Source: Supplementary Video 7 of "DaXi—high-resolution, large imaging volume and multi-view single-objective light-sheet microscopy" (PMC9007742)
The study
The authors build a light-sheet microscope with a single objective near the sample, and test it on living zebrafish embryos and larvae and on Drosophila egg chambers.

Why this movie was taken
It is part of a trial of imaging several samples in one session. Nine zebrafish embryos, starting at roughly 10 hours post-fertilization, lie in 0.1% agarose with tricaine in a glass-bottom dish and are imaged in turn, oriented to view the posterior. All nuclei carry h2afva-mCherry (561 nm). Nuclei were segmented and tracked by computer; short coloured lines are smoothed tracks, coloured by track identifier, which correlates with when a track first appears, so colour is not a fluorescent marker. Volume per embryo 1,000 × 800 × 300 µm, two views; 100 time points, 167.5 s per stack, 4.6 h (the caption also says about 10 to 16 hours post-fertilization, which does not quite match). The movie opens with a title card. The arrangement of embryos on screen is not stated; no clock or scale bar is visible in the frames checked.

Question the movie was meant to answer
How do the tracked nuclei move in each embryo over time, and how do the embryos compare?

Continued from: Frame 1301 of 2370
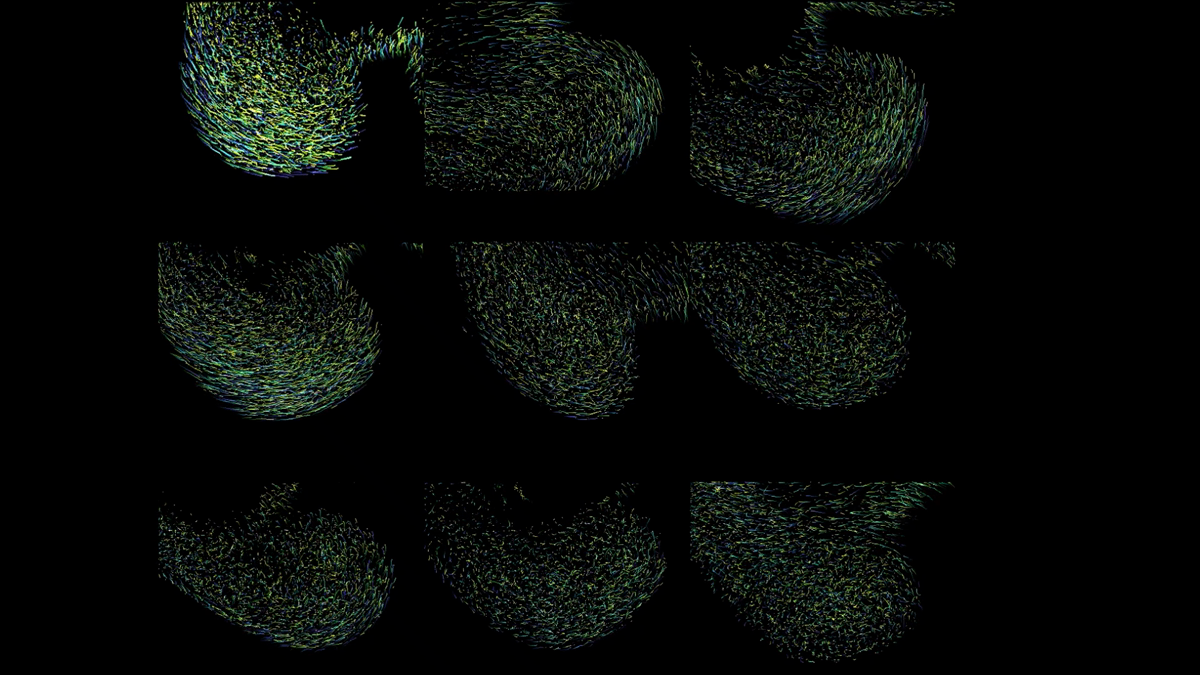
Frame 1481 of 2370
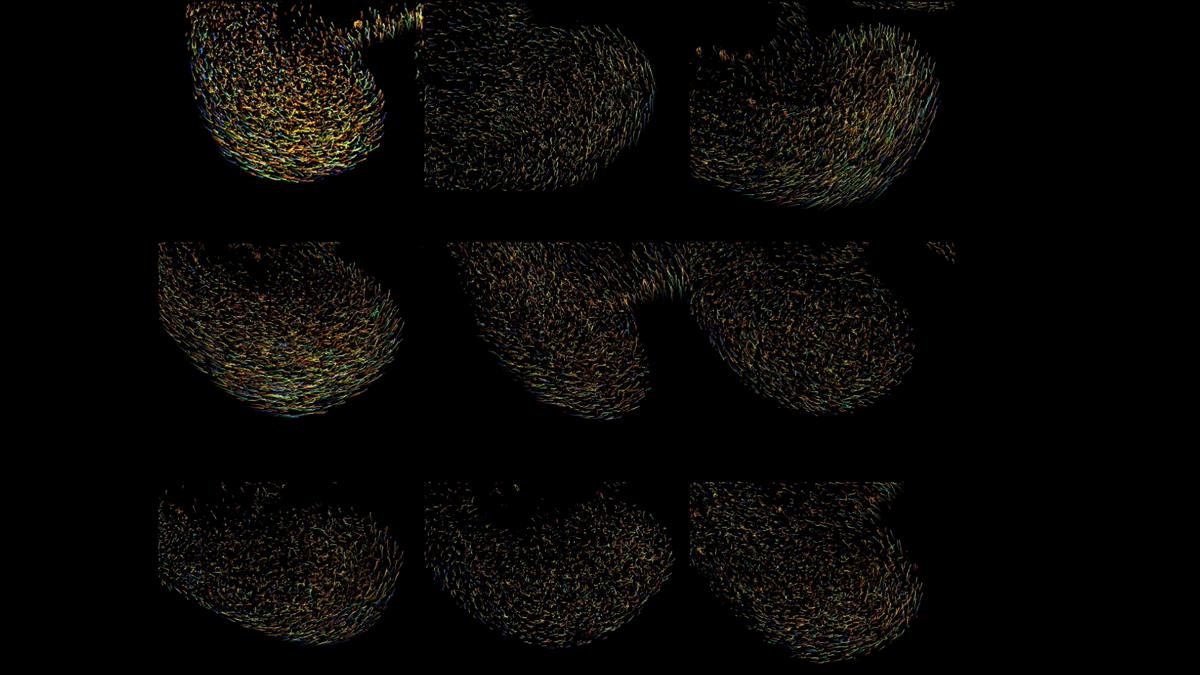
The tailbuds keep extending and curling around the yolk, but embryos differ in how much. In several, the tip advances and the notch beneath it deepens. One sibling's tip swings toward the yolk side as its outer flank draws in, while another barely advances and its streaming weakens.

Nuclei along the outer margin still leave long, aligned tracks. In most embryos the interior tracks have become short and variably oriented, but in two the alignment reaches well into the core, one of them an embryo that circulated earlier. Uniform drift would not produce this difference between margin and core. Rotation about the yolk could make outer nuclei faster, but would not by itself deepen the notch, so tissue deformation probably contributes. Shorter interior tracks would fit progenitors exchanging neighbours, or slowing as they join the mesoderm, although movement in depth would also shorten them. The siblings may simply be at different points in the same sequence.

Later-starting tracks increasingly fill the interiors, while older ones persist mainly at margins. Superficial nuclei may divide less, or crowded deep nuclei may simply be harder to follow.

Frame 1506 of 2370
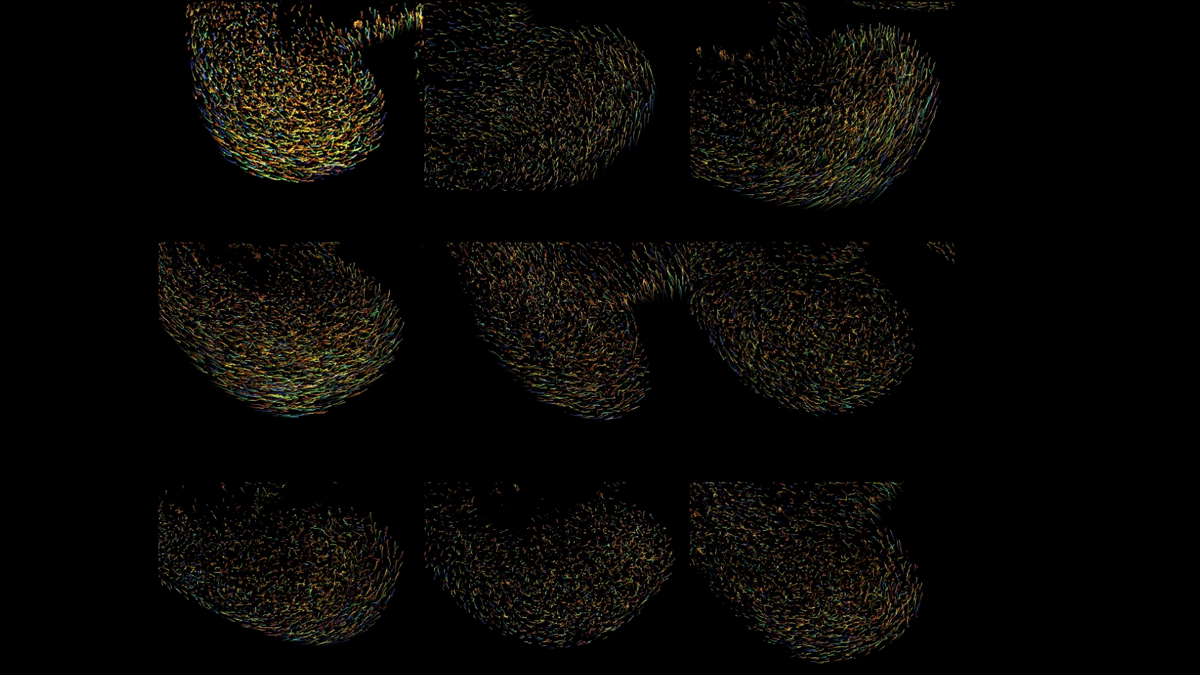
The nine tailbuds show no growth or cell rearrangement over this interval: tips, notches and yolk-covering strips hold their positions, and nearly the same tracks remain. All nine embryos stopping together points to developmental time being held in playback rather than arrested morphogenesis. If the tracks cover only recent movement, stationary cells would have made them shorten as time advanced, but they have not.

The held moment shows how siblings differ. In some, long aligned tracks form a broad stream around the outer flank and tip. In another, short, variably oriented tracks fill the interior, and coherent movement is mostly confined to a thin margin. Surface epithelium moving as a sheet over mixing progenitors could produce this, but progenitors moving along the line of sight would also look short. My earlier note of weakened streaming in one embryo therefore need not mean slower cells; a view from another angle could distinguish these possibilities.

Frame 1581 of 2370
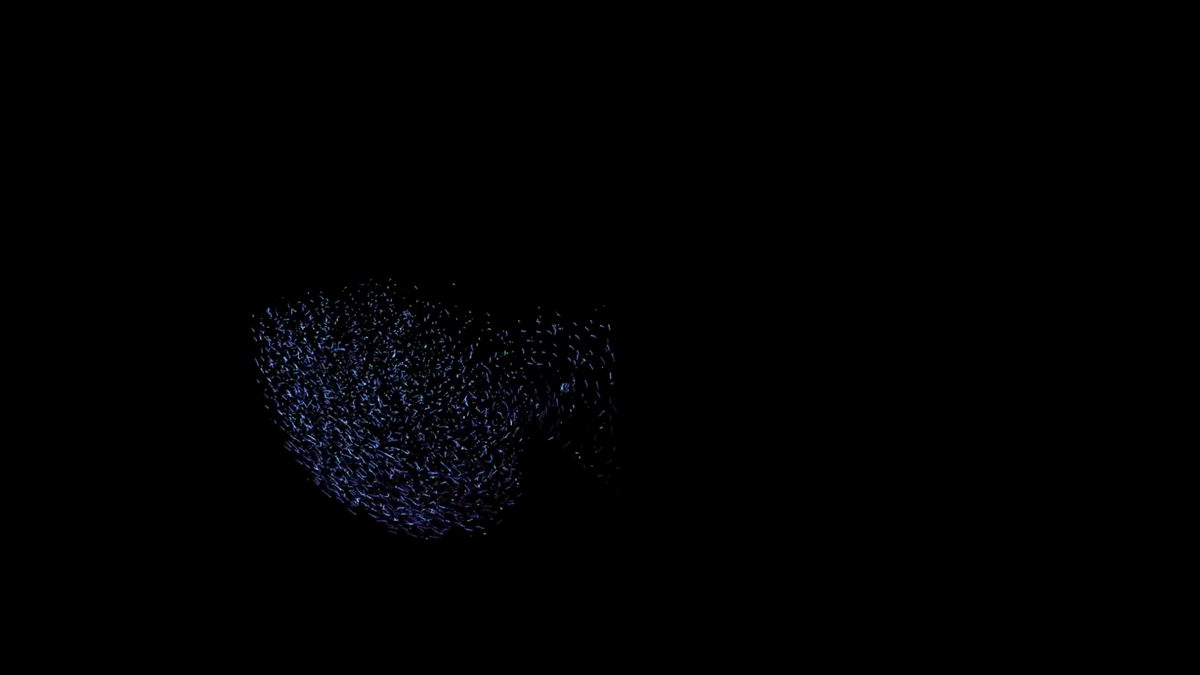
One embryo's tailbud now runs backward in developmental time: later-starting tracks give way to the earliest ones, and the yolk-covering strip broadens again. Its siblings are simply no longer displayed.

Read in developmental order, nuclei in the strip move together along arcs as the layer shifts, while tailbud nuclei circle a quieter centre near the notch. Streaming then strengthens around the outer flank and through the lower body, before interior tracks become short and variably oriented. This sequence could reflect tailbud rotation, then directed progenitor flow around the tip, then neighbour exchange among progenitors and slowing as cells join the mesoderm. The later disorder is therefore a phase rather than a fixed trait of this embryo, although the view also shifts, so movement in depth may contribute.

The short tracks at the end probably reflect how little history exists near the start of tracking, so they do not show that cells began slowly.

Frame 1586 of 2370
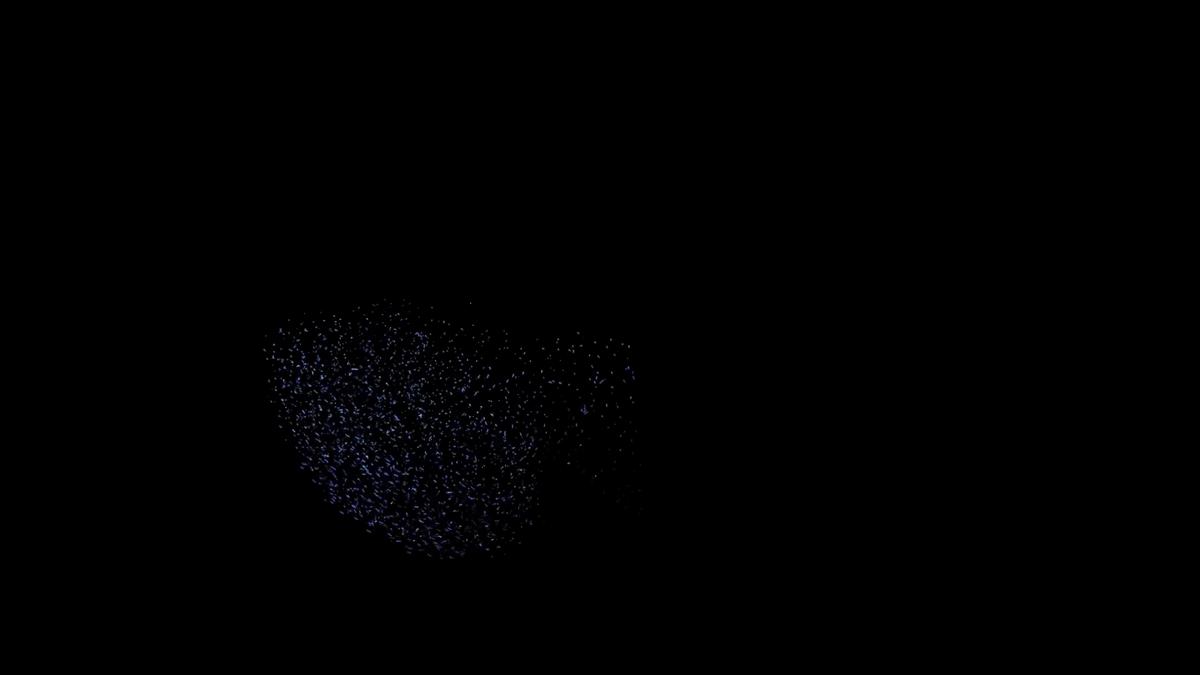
This embryo's tailbud does not visibly rearrange; the display is returning to near the start of tracking and fading. Within a few frames, tracks shrink almost to points along the outer flank, in the interior and over the yolk strip alike, while the rounded tip, the notch beneath it and the sparse strip keep their arrangement. Cells stopping together would be an unlikely cause. Loss of recorded history explains the shortening better and supports the previous note's reading. The dimming likewise says nothing about nuclear survival, since dots still fill the tailbud.

The flank tracks are the last to keep a recognisable common direction, consistent with outer nuclei moving farther per unit time than interior ones even in this early window. The embryo also shifts slightly as a whole, probably through a change of view, though drift could contribute. What remains is essentially a map of starting positions: a crowded tailbud, probably mostly progenitors beneath surface epithelium, beside a thin yolk-covering layer.

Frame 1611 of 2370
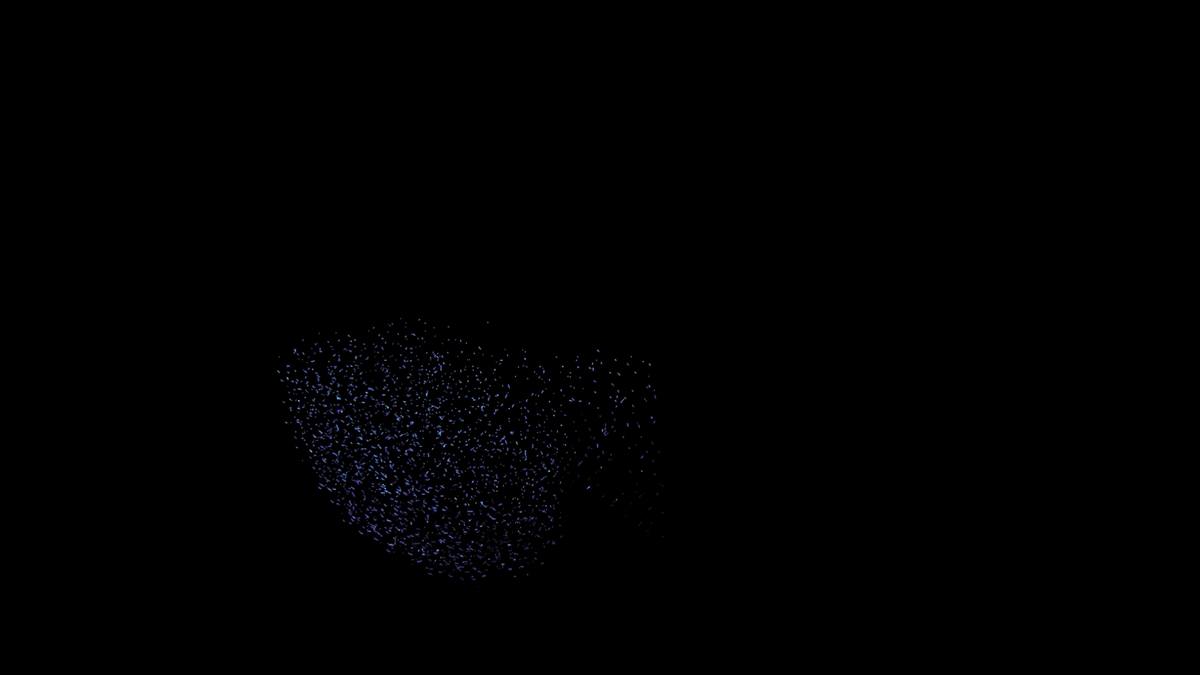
This embryo's tailbud is back at its earliest tracked moments, and developmental time now probably runs forward again. Tracks shrink to sparse, faint points and then lengthen into short segments inside nearly the same outline, with tip, notch and yolk-covering strip in place. Tissue rearrangement is therefore too small to see, and the brief loss of points is not loss of nuclei.

Even with so little history, nuclei along the outer flank trace segments mostly parallel to the margin, while many in the interior and near the upper edge remain almost dots. Outer cells are thus probably already moving along the surface, as expected if a superficial sheet or early progenitor stream moves around the tailbud, although whole-embryo rotation would also favour the periphery. Few strip segments share one direction, so the layer's collective displacement is not yet evident. Because this replays the same early window, its agreement with the previous note is not independent confirmation.

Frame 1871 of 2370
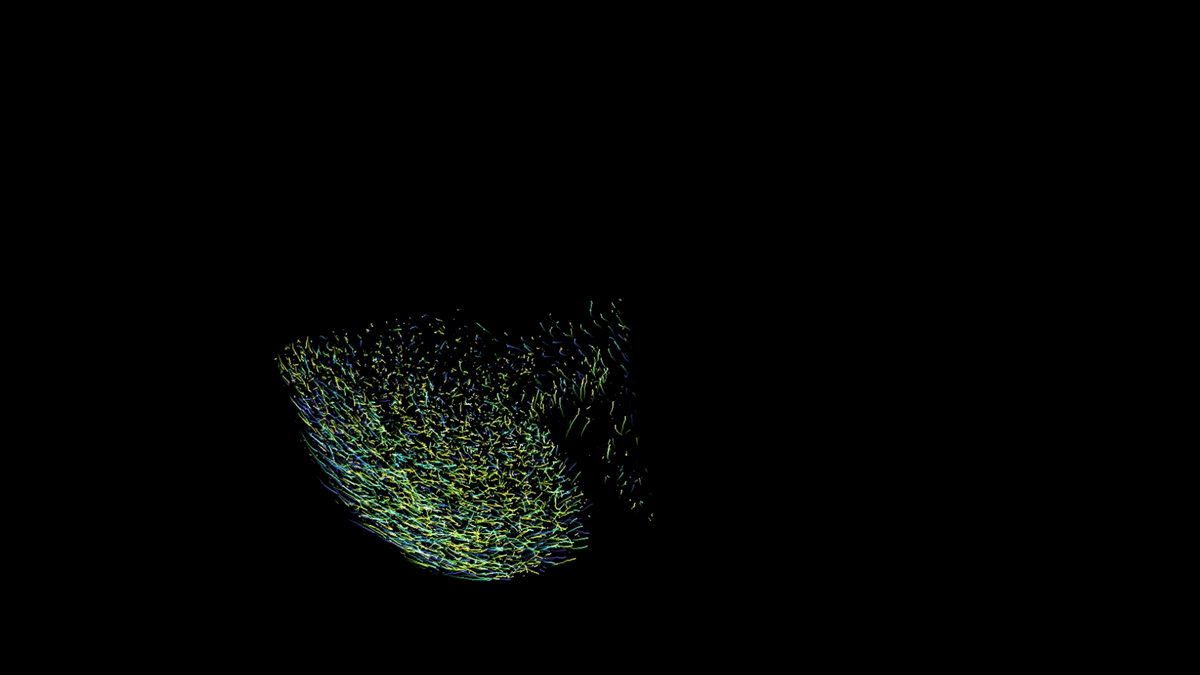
This embryo's tailbud passes from circulating movement to a broad stream along its outer flank and around its tip. Early on, nuclei in the yolk-covering strip share long arcs, while tailbud tracks curve around the margins of a mixed, less aligned interior. Later, alignment spreads inward until much of the lower body streams nearly in parallel, as the tip advances toward the yolk side, the outer flank draws in and the notch deepens. The strip thins and retreats.

Streaming this broad is harder to explain by a thin surface sheet alone, so deeper progenitors probably join it, although surface nuclei also project over the interior. Tracks stay short near the upper edge, so movement is graded. Tissue curling or progenitor flow could produce that gradient, as could rotation about a pivot there; the changing notch favours some deformation. Later-starting tracks now dominate, but broken tracks or divisions could both contribute. This replay supports the forward order inferred earlier, without being independent evidence.

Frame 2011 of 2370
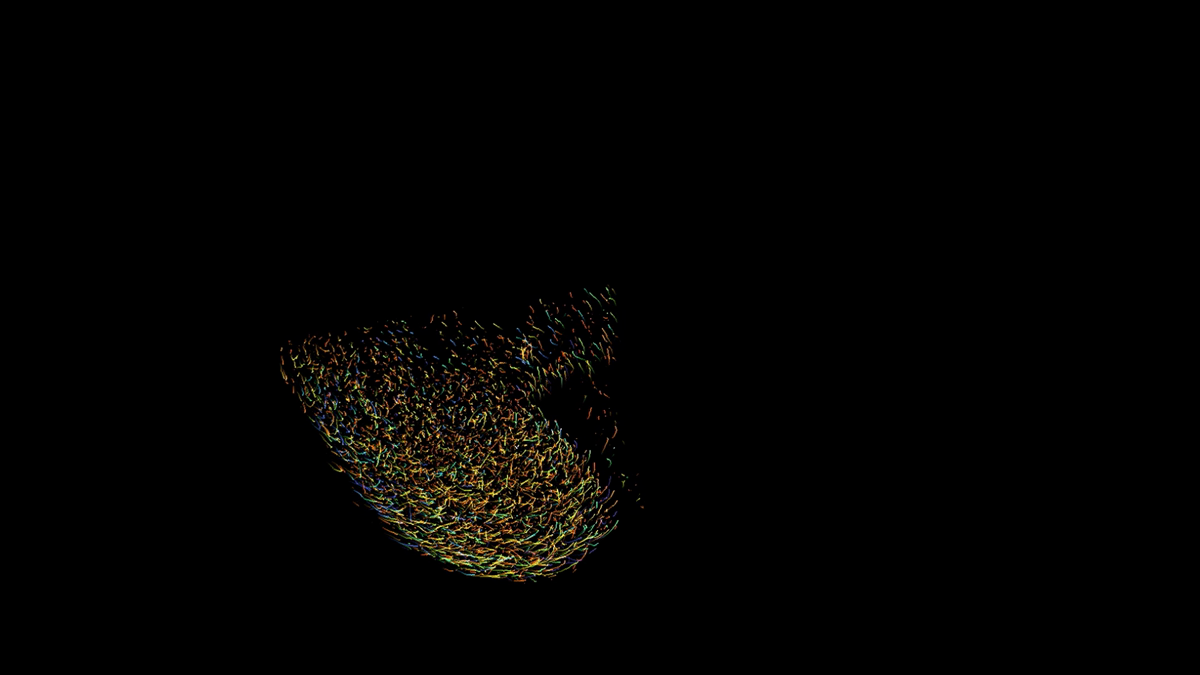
This embryo's tailbud changes from broad streaming to a slower-looking, mixed interior bounded by a thinner coherent margin. The stream holds until roughly the middle of the interval; alignment is then lost gradually, first in the centre and toward the notch, then outward, until nuclei trace long, parallel paths mainly around the lower flank and tip. Meanwhile the tip advances toward the yolk side, the flank draws in and the notch opens further, so shape change continues as the stream weakens.

Progenitors exchanging neighbours, then slowing as they join the mesoderm, would fit, with surface cells or remaining progenitors still flowing around the tip. Newly started interior tracks could look short simply because they have little history, but many older marginal tracks shorten too, favouring some real slowing or a turn into depth.

The sparse nuclei beside the notch dwindle, while those above it become more uniformly oblique, suggesting that part still moves as a sheet. The upper flank barely shifts, so swinging about that end may carry part of the tip's advance, rather than new tissue alone.

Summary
The posterior end of a zebrafish embryo lengthens as tailbud progenitors feed the axis; in other work, mesodermal progenitors move rapidly and in disorder, then slow sharply as they join presomitic mesoderm [PMC12633790]. Nine embryos were recorded for a stated 4.6 h from roughly 10 hours post-fertilization, but the display probably covers only part of this: tailbuds already protrude at the start, and each forward run has about 42 steps rather than 100. Events are best placed by frame.

At frames 441-517, h2afva-mCherry nuclei form dense, rounded tailbuds beside sparse yolk-covering layers, with only the viewpoint changing. From about 530 to 942 several tailbuds bulge and the notch beneath them deepens; playback then rewinds to about 1029. Tracked nuclei replace the histone signal there and repeat the outgrowth to about 1450, where time is held until 1506.

One embryo then rewinds (to about 1590) and replays to about 2012, after which the display is held to the end. Its tailbud passes from circulating movement, through a broad stream around the flank and tip (by 1871), to a mixed interior with a coherent margin (2011).

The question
The movie answers this partly. Early on, in at least four embryos, nuclei on the outer flank move toward the tip while yolk-side nuclei return toward the trunk with the yolk-covering layer, around a quiet centre (530-750, tracks 1046-1200). Later, flank nuclei stream toward the tip and the yolk side quietens (800-942, tracks 1301-1481). Margins stay more aligned than cores in most embryos.

Siblings share this plan but not its strength. In outline, five enlarge by about 20-25%, one by 11%, and three by 5% or less. In two, alignment reaches well into the core late in the run; in another, nuclei move at about half the usual speed with little common direction. Nuclear density is nearly equal in all nine, so brightness differences do not mean different cell numbers. Mounting, exact age and tracking could explain the rest. Absolute speeds, depth movement and left-right symmetry cannot be read without a scale, a clock or a second view. The replay adds detail on one embryo, not independent evidence.

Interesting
1. The enlarged embryo's streaming spreads inward, holds until about 1925, then gives way to disorder from the centre outward (1611-2011). Progenitors may change from directed flow to mixing before they join the mesoderm. Confidence is moderate for the pattern, low for the cause. Subtract whole-embryo rotation, then measure 3D neighbour exchange alongside a live tbx16 or tbx6 reporter.

2. The yolk-covering layer retreats toward the trunk as flank nuclei advance (530-942, 1046-1481). Tailbud outgrowth and this layer could be mechanically coupled, or both could follow rotation of the tailbud. Confidence in coupling is low. Measure both in the whole imaged field, label epithelium and yolk syncytium separately, then laser-cut the layer and see whether the tip's advance changes.

3. One embryo shows a yolk-side, nucleus-poor cleft that opens by about 750 and narrows as its tailbud extends (to 942); it retraces these steps when playback rewinds, so it belongs to development. It may be Kupffer's vesicle or a fold; confidence in either is low. A sox17 reporter with membrane and cilia labels would identify a vesicle and show whether its lumen really closes.

